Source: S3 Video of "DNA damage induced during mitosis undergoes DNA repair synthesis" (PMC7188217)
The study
The authors use a focused 780 nm femtosecond laser to damage a submicron spot on chosen chromosomes of living dividing cells in culture, then study the response to the damage and the later fate of the cells.

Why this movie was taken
It belongs to the long-term follow-up of cells damaged at different stages (metaphase, anaphase or G1). Here the cell was irradiated in anaphase. The cells are probably U2OS (human osteosarcoma), the paper's default line; the caption does not name the line. Single panel, apparently phase contrast, with no fluorescent marker. Cells grow on gridded glass-bottom dishes. Damage was made through a 63x objective; follow-up images were taken with a 20x objective. A thin white outline marks a region in the frames shown, presumably the followed cell or its descendants. The printed date and clock run from 13 April 2012, 14:35:25, to 15 April, 06:41:45, about 40 h over 204 frames (about 12 min per frame on average). No scale bar is visible.

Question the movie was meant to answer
What happens to a cell damaged in anaphase, and to any descendants, over the following hours?

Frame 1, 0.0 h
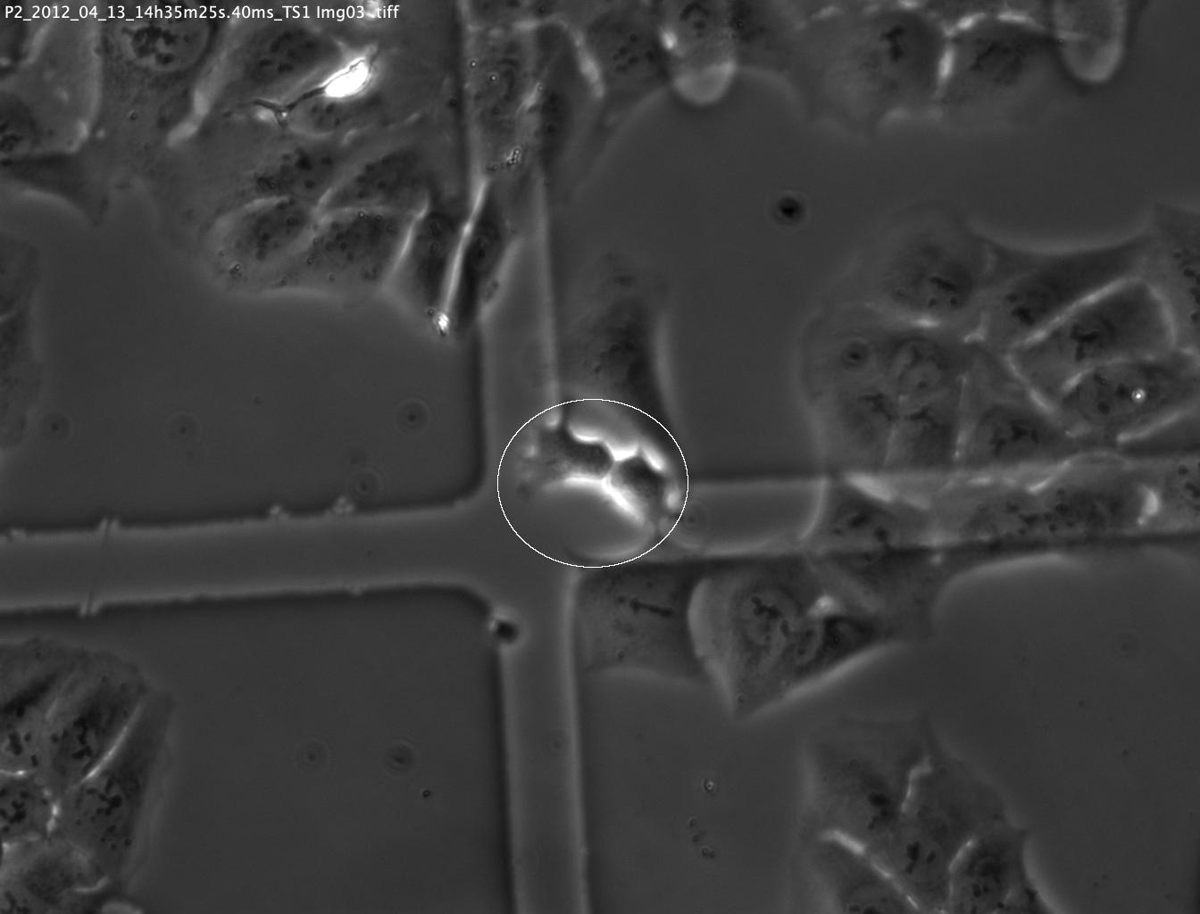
The system is a set of adherent human cancer cells, probably U2OS, growing as flat islands with bare glass around them. Normally, anaphase separates the sister chromatids, an actomyosin ring cleaves the cytoplasm, and the daughters re-form nuclei, flatten and enter G1. A laser-induced break made in anaphase comes too late for the spindle checkpoint to stop segregation, so the damage passes to one or both daughters. In other work, mitotic cells phosphorylate 53BP1 to keep it off damaged chromatin, and dephosphorylate it in late mitosis so that it can bind breaks in G1 (PMC6751209), where p53 and p21 can arrest the cell. The movie asks whether these descendants arrest, divide again or die.

The irradiation has already happened, and the outlined cell seems to be finishing division. Two thick, dark cell bodies sit side by side with bright refractile margins and a bright boundary between them, as expected of new daughters that have not yet flattened. The smooth, rounded area below them has no cytoplasmic granules and matches the brightness of bare glass elsewhere in the groove, so it is probably an uncovered gap framed by the cells. Whether abscission is complete, and which daughter carries the damage, cannot be read from phase contrast. Most neighbours are flat, with dark nucleoli visible in many, so they are in interphase and give an undamaged comparison. One very refractile cell in the upper-left island is rounded or retracted, either dividing or dying.

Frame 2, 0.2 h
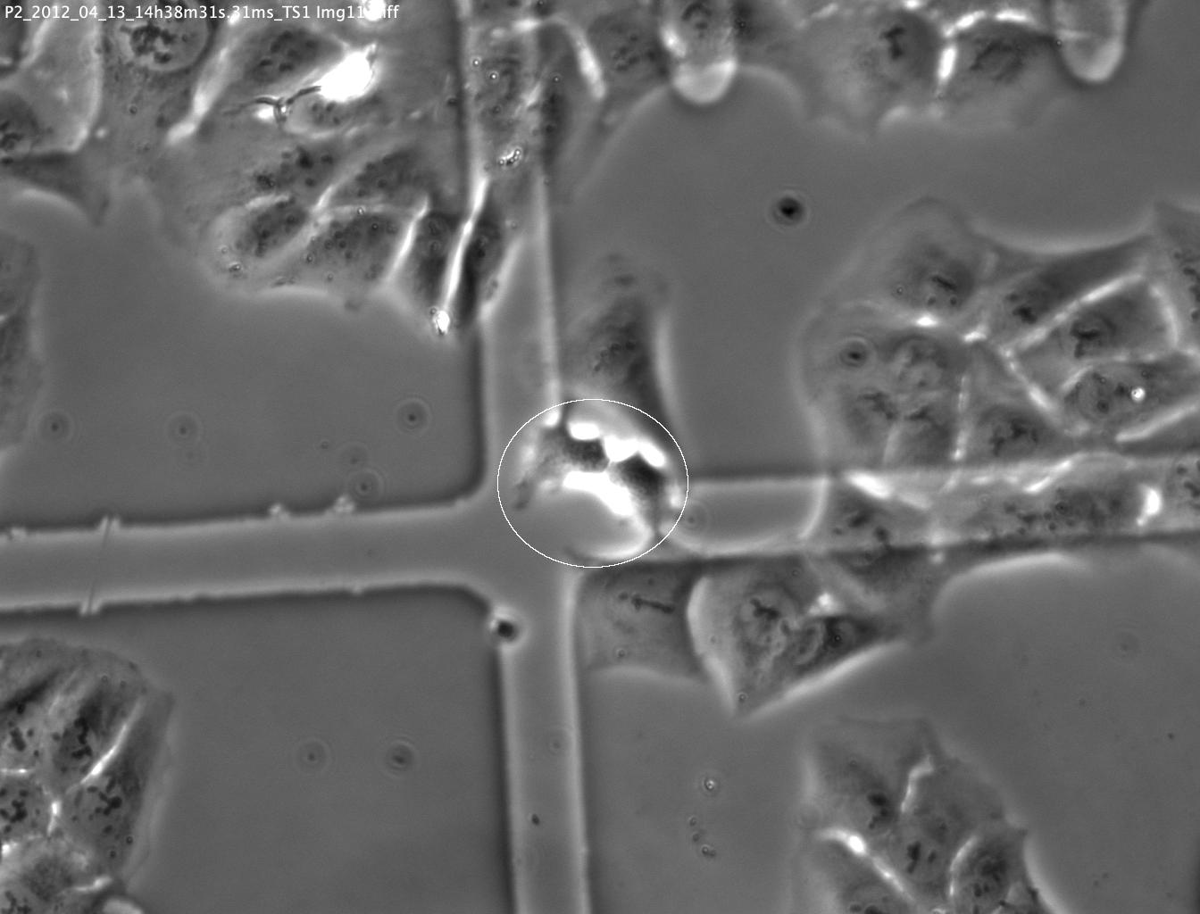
The two daughters remain side by side and thick, still joined along a narrow boundary, so they are in very late division or the first minutes of G1. The printed clock advances only about 3 min, too little to judge arrest or survival. The daughter farther from the island on the right may be starting to respread: its granular cytoplasm and a darker edge reach slightly farther outward and down than before. Respreading normally follows mitotic exit, as falling Cdk1 activity lets cortical tension relax and focal adhesions re-form. If this is real, the anaphase damage has not blocked this early step. The whole image is brighter, so the stronger halo around the pair is not evidence of renewed rounding.

The smooth lobe below the pair keeps its shape and matches the bare glass in tone, so it may be a very thin lamella or a gap framed by the cells. The neighbours, including the refractile cell, show no clear change of state.

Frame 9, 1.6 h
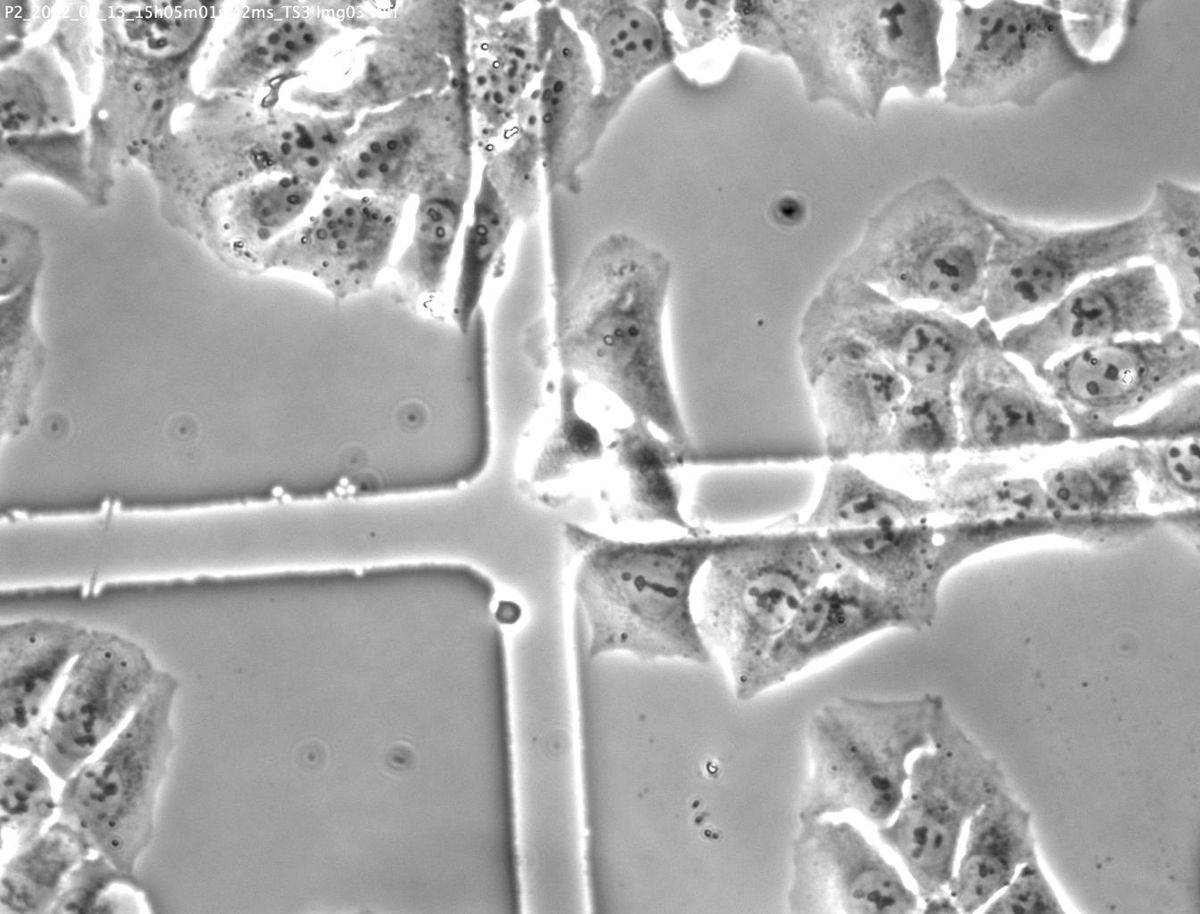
Both daughters are leaving mitotic rounding and spreading as early G1 cells. Their bright margins shrink over successive frames while the dark bodies lengthen and move slightly apart. The left daughter extends a broad, granular skirt of cytoplasm outward, and the right one stretches into a narrow spindle shape. This supports the earlier hint of respreading: cortical actomyosin is probably relaxing while Rac-driven lamellae and new adhesions pull the cells flat. Anaphase damage has therefore not blocked this step, but spreading says nothing about whether the breaks are repaired or p53 is active. Both cells remain thick, with no clear nuclei, and a thin midbody bridge could still join them.

The printed clock gives only about 27 min since the previous frame, a normal pace for post-mitotic spreading. Sharper focus now reveals neighbours' nucleoli, so these are not newly formed. The cell just below is flat, and its persistent dark bar is probably an elongated nucleolus rather than a metaphase plate.

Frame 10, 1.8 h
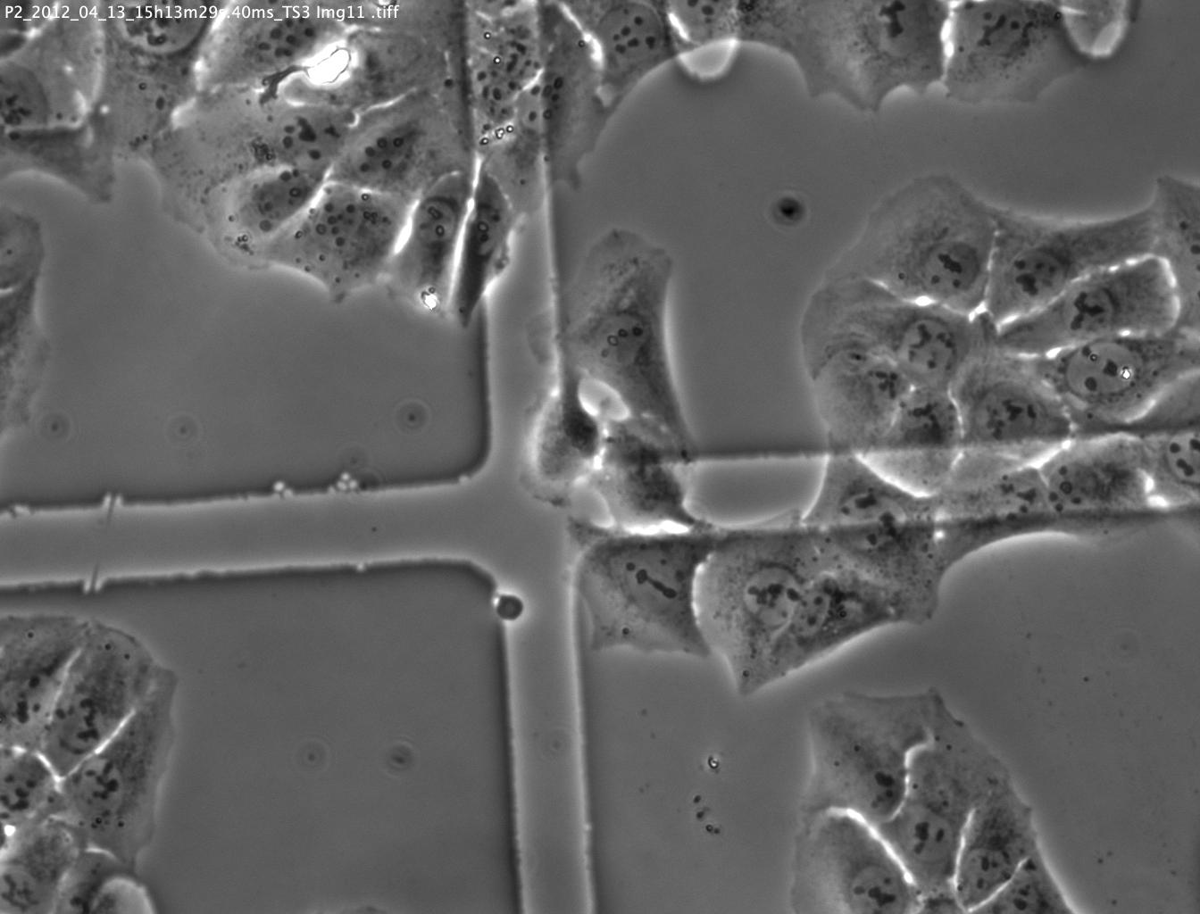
Both daughters continue to flatten into early G1 over about 8 min on the printed clock. The right daughter has the clearer change: its dark body has thinned into a broader sheet of granular cytoplasm reaching toward its sister. The left daughter is now teardrop-shaped, its dark body tapering into a process along the grid edge, with a paler, granular skirt on its outer side. The frame is darker overall, so the weaker halos alone do not prove flattening; the changed outlines are better evidence. Probably, new adhesions and actin-driven protrusion are drawing out the cell edges as cortical tension falls.

The sisters still touch along a beaded bright seam, so abscission remains unresolved, and neither shows a distinct nucleus with nucleoli, unlike the neighbours. The smooth lobe beside the pair now looks more like bare glass framed by cells and grid edges than spreading cytoplasm. The flat cell below keeps its dark bar within a visible nucleus, supporting a nucleolus.

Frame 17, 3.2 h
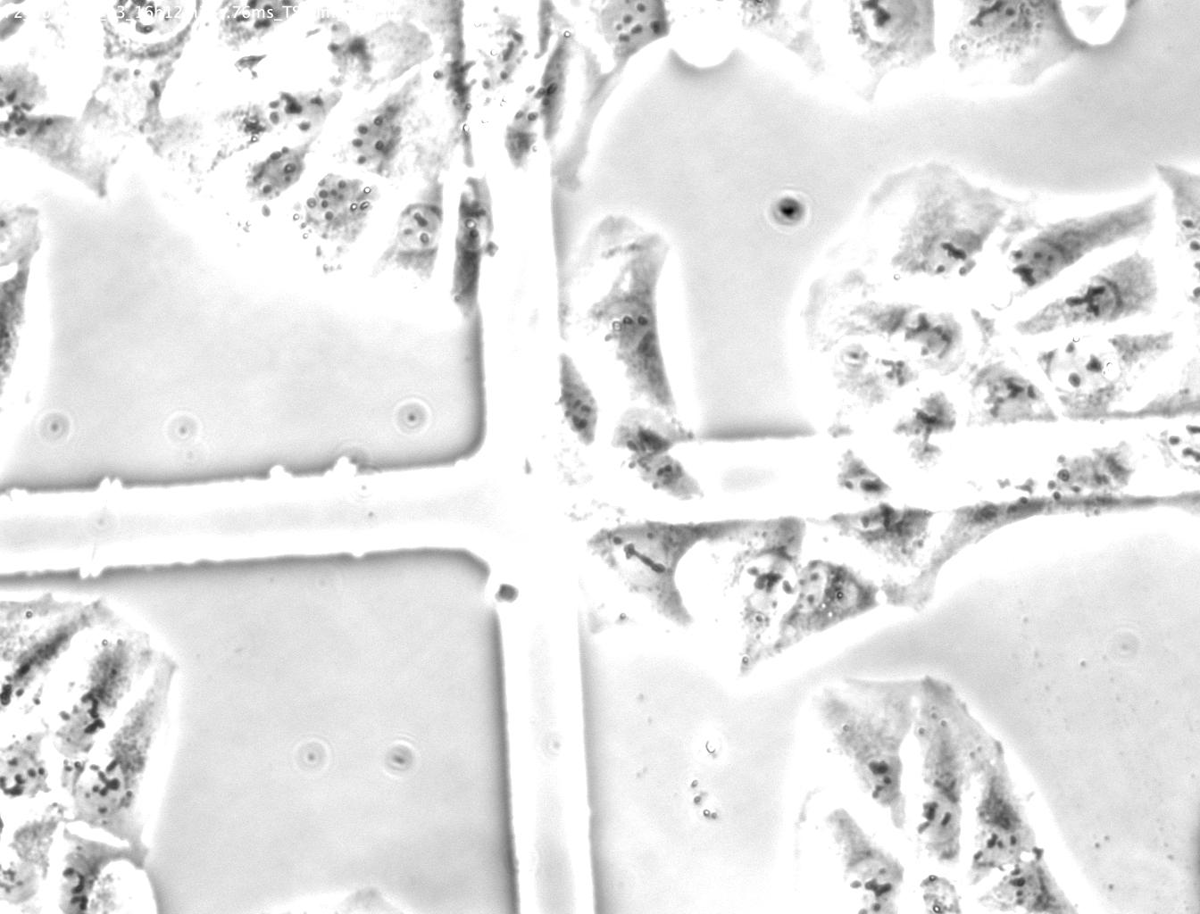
Over about an hour on the printed clock, both daughters complete most of their respreading and begin to look like interphase cells. The left daughter changes most: its dark teardrop body broadens into a flat, granular polygon, fastest in the first 45 minutes or so. The bright oval gaps between the sisters and the elongated cell above shrink to narrow seams, so these were probably bare glass being covered by advancing lamellae as the cells make contact.

Dark, compact bodies now stand out in both daughters, most likely nucleoli. In other cells, they rebuild as falling Cdk1 activity lets RNA polymerase I restart and prenucleolar bodies fuse. If so, anaphase damage has not prevented gross nuclear reassembly in either sister, although repair and p53 status remain invisible.

The current frame is overexposed, so the apparent loss of the sisters' edges is not retraction. Abscission is still unresolved. The cell below keeps its dark bar, further weakening a metaphase reading.

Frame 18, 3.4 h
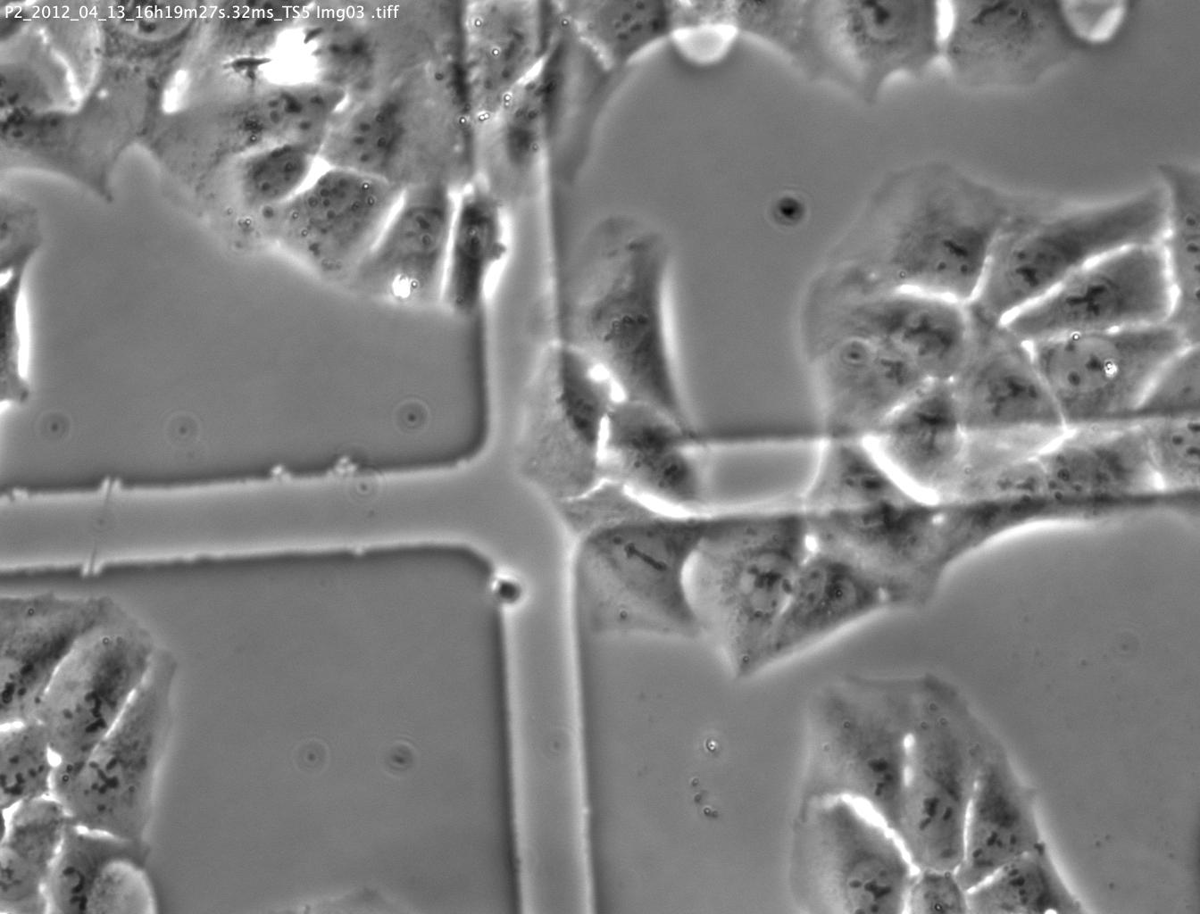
The daughters continue early G1 with little clear change, about 1 h 44 min after the first frame by the printed clock. Exposure has returned to normal, so the cell edges that reappear are not new growth.

The left daughter still has a broad, thin, granular lamella on its outer side, across the grid line, while its dark central body stays thick beside its sister. The right daughter remains compact, with a bright, steep margin along its lower side. Respreading is therefore less complete than I said at 3.2 h: adhesion and actin-driven protrusion have probably flattened the periphery ahead of the cell bodies.

Compact dark bodies persist in both sisters at this different exposure, supporting nucleoli and hence reassembled nuclei. Neither daughter shows blebbing, shrinkage or detachment, so the anaphase damage has caused no visible early death. Repair and arrest remain unreadable, and the bright seam between the sisters could still hide a midbody bridge.

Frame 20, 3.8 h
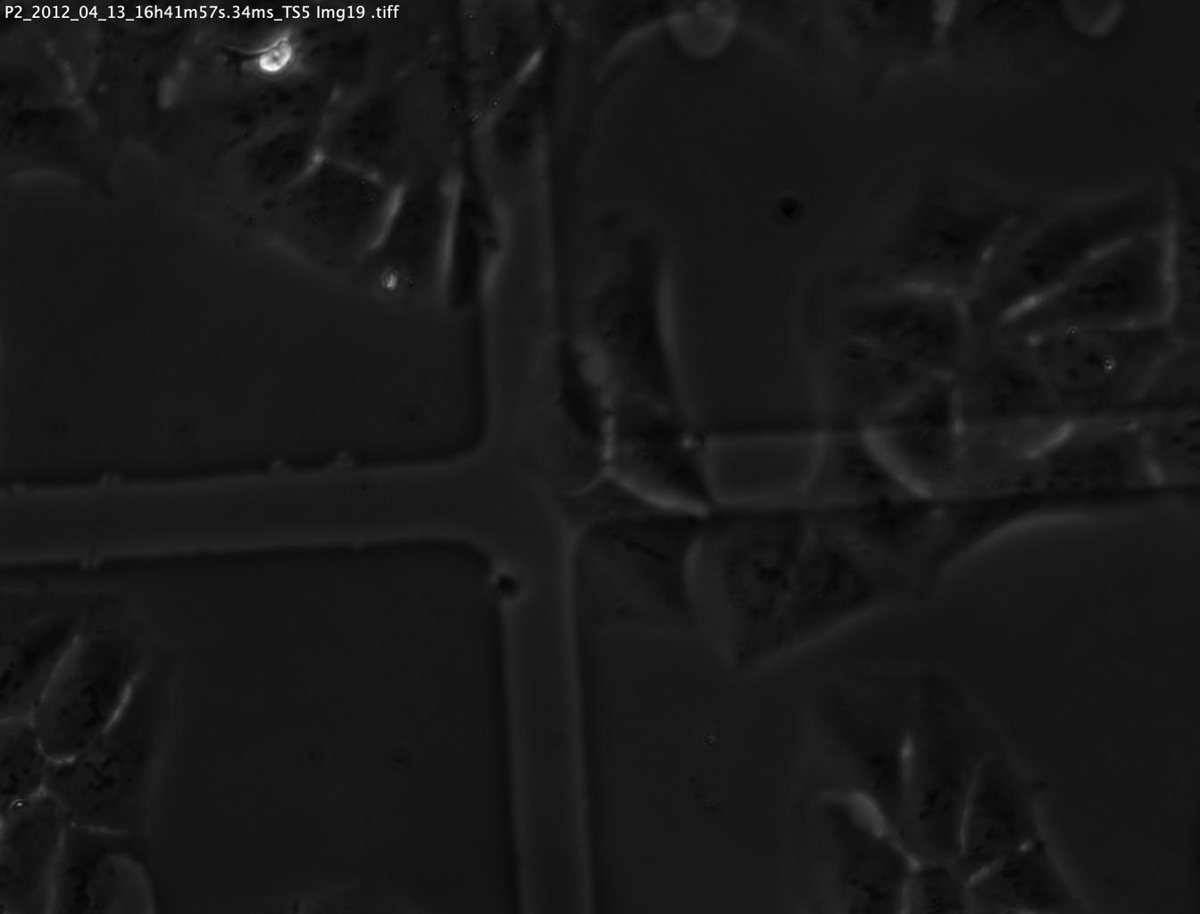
The daughters continue early G1 spreading slowly over about 22 min on the printed clock, now roughly 2 h into the record. The right daughter shows the clearest change: its lower corner extends a short way along the grid line toward the island, mostly by 3.6 h, so its compact body is still being drawn out. Probably, actin-driven protrusion and new adhesions guided by the groove pull this edge forward. The bright beads between the left daughter and the elongated cell above soften into a paler patch, which would fit the cells closing against each other, but weaker illumination contributes.

The current frame is severely underexposed, so the faded lamella and nucleoli are not evidence of retraction or nuclear change. Both sisters remain attached, without visible blebbing or rounding. Two hours is too early to separate damage-induced arrest from ordinary G1, and the seam still leaves abscission unresolved.

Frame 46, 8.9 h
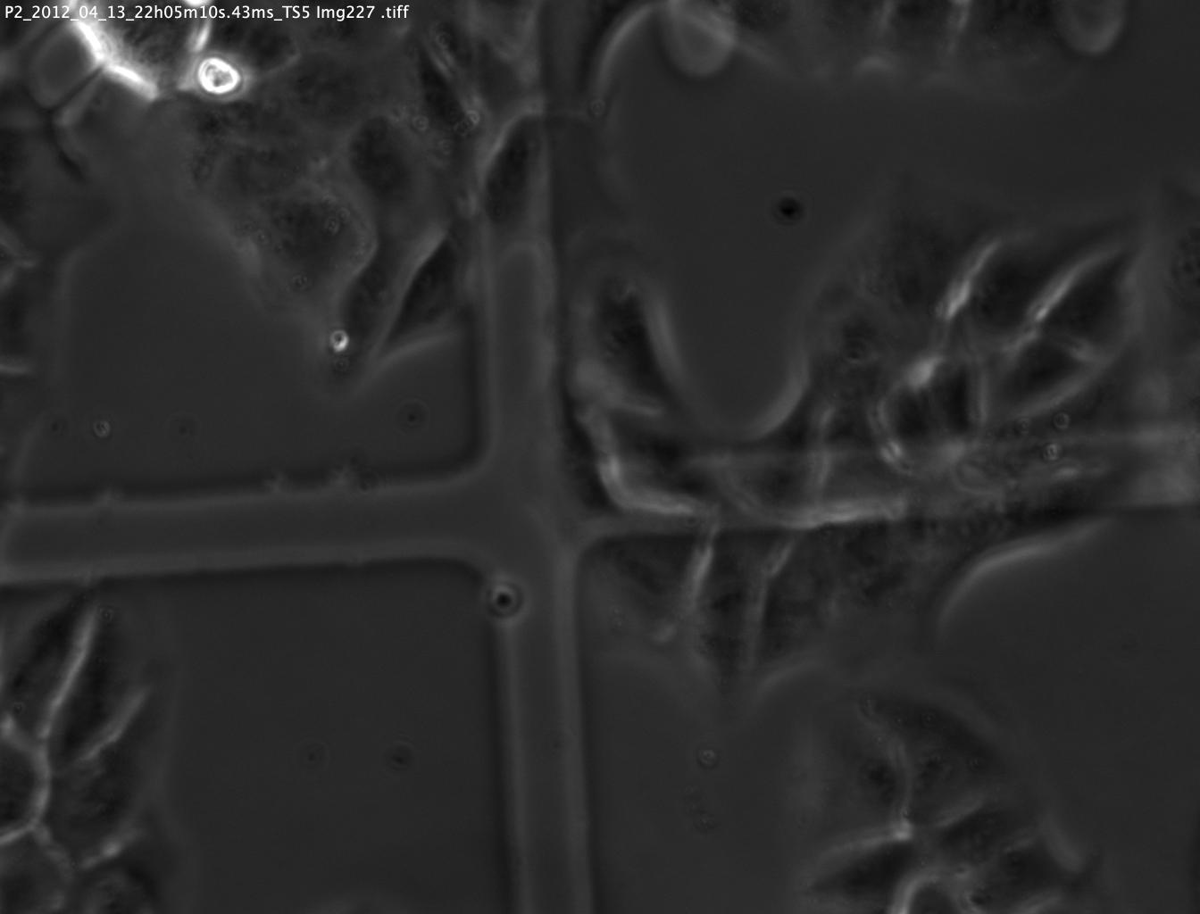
The irradiated cell's daughters are settling into a contacted epithelial-like sheet, with no visible division, rounding or death over about 5 h 20 min on the printed clock. The gap along the grid line between the right daughter and the island closes mostly by 5.5–6.3 h, probably through actin-driven lamellae from both sides that stop advancing on contact. The outline returns repeatedly between 4.5 and 7.7 h, always around the same two cells with a bright seam between them, so sister identity is well supported. The right daughter is now a flat, elongated cell with a bright lower margin. The left is a narrow dark strip on the outer side of the seam; its broad lamella is no longer distinct, but soft focus leaves retraction and nucleoli uncertain.

Neighbours provide the comparison: one island cell rounds by 4.5 h, forms a two-lobed figure by 5.5 h and leaves flattened cells by 6.3 h. Another is a sphere at 7.3–7.9 h, a refractile pair at 8.1 h and respreading by 8.9 h. Conditions therefore permit division, but sisters about 7.5 h old would not yet be due, so arrest remains untested. The persistently small, refractile upper-left cell is more likely dying than in normal mitosis.

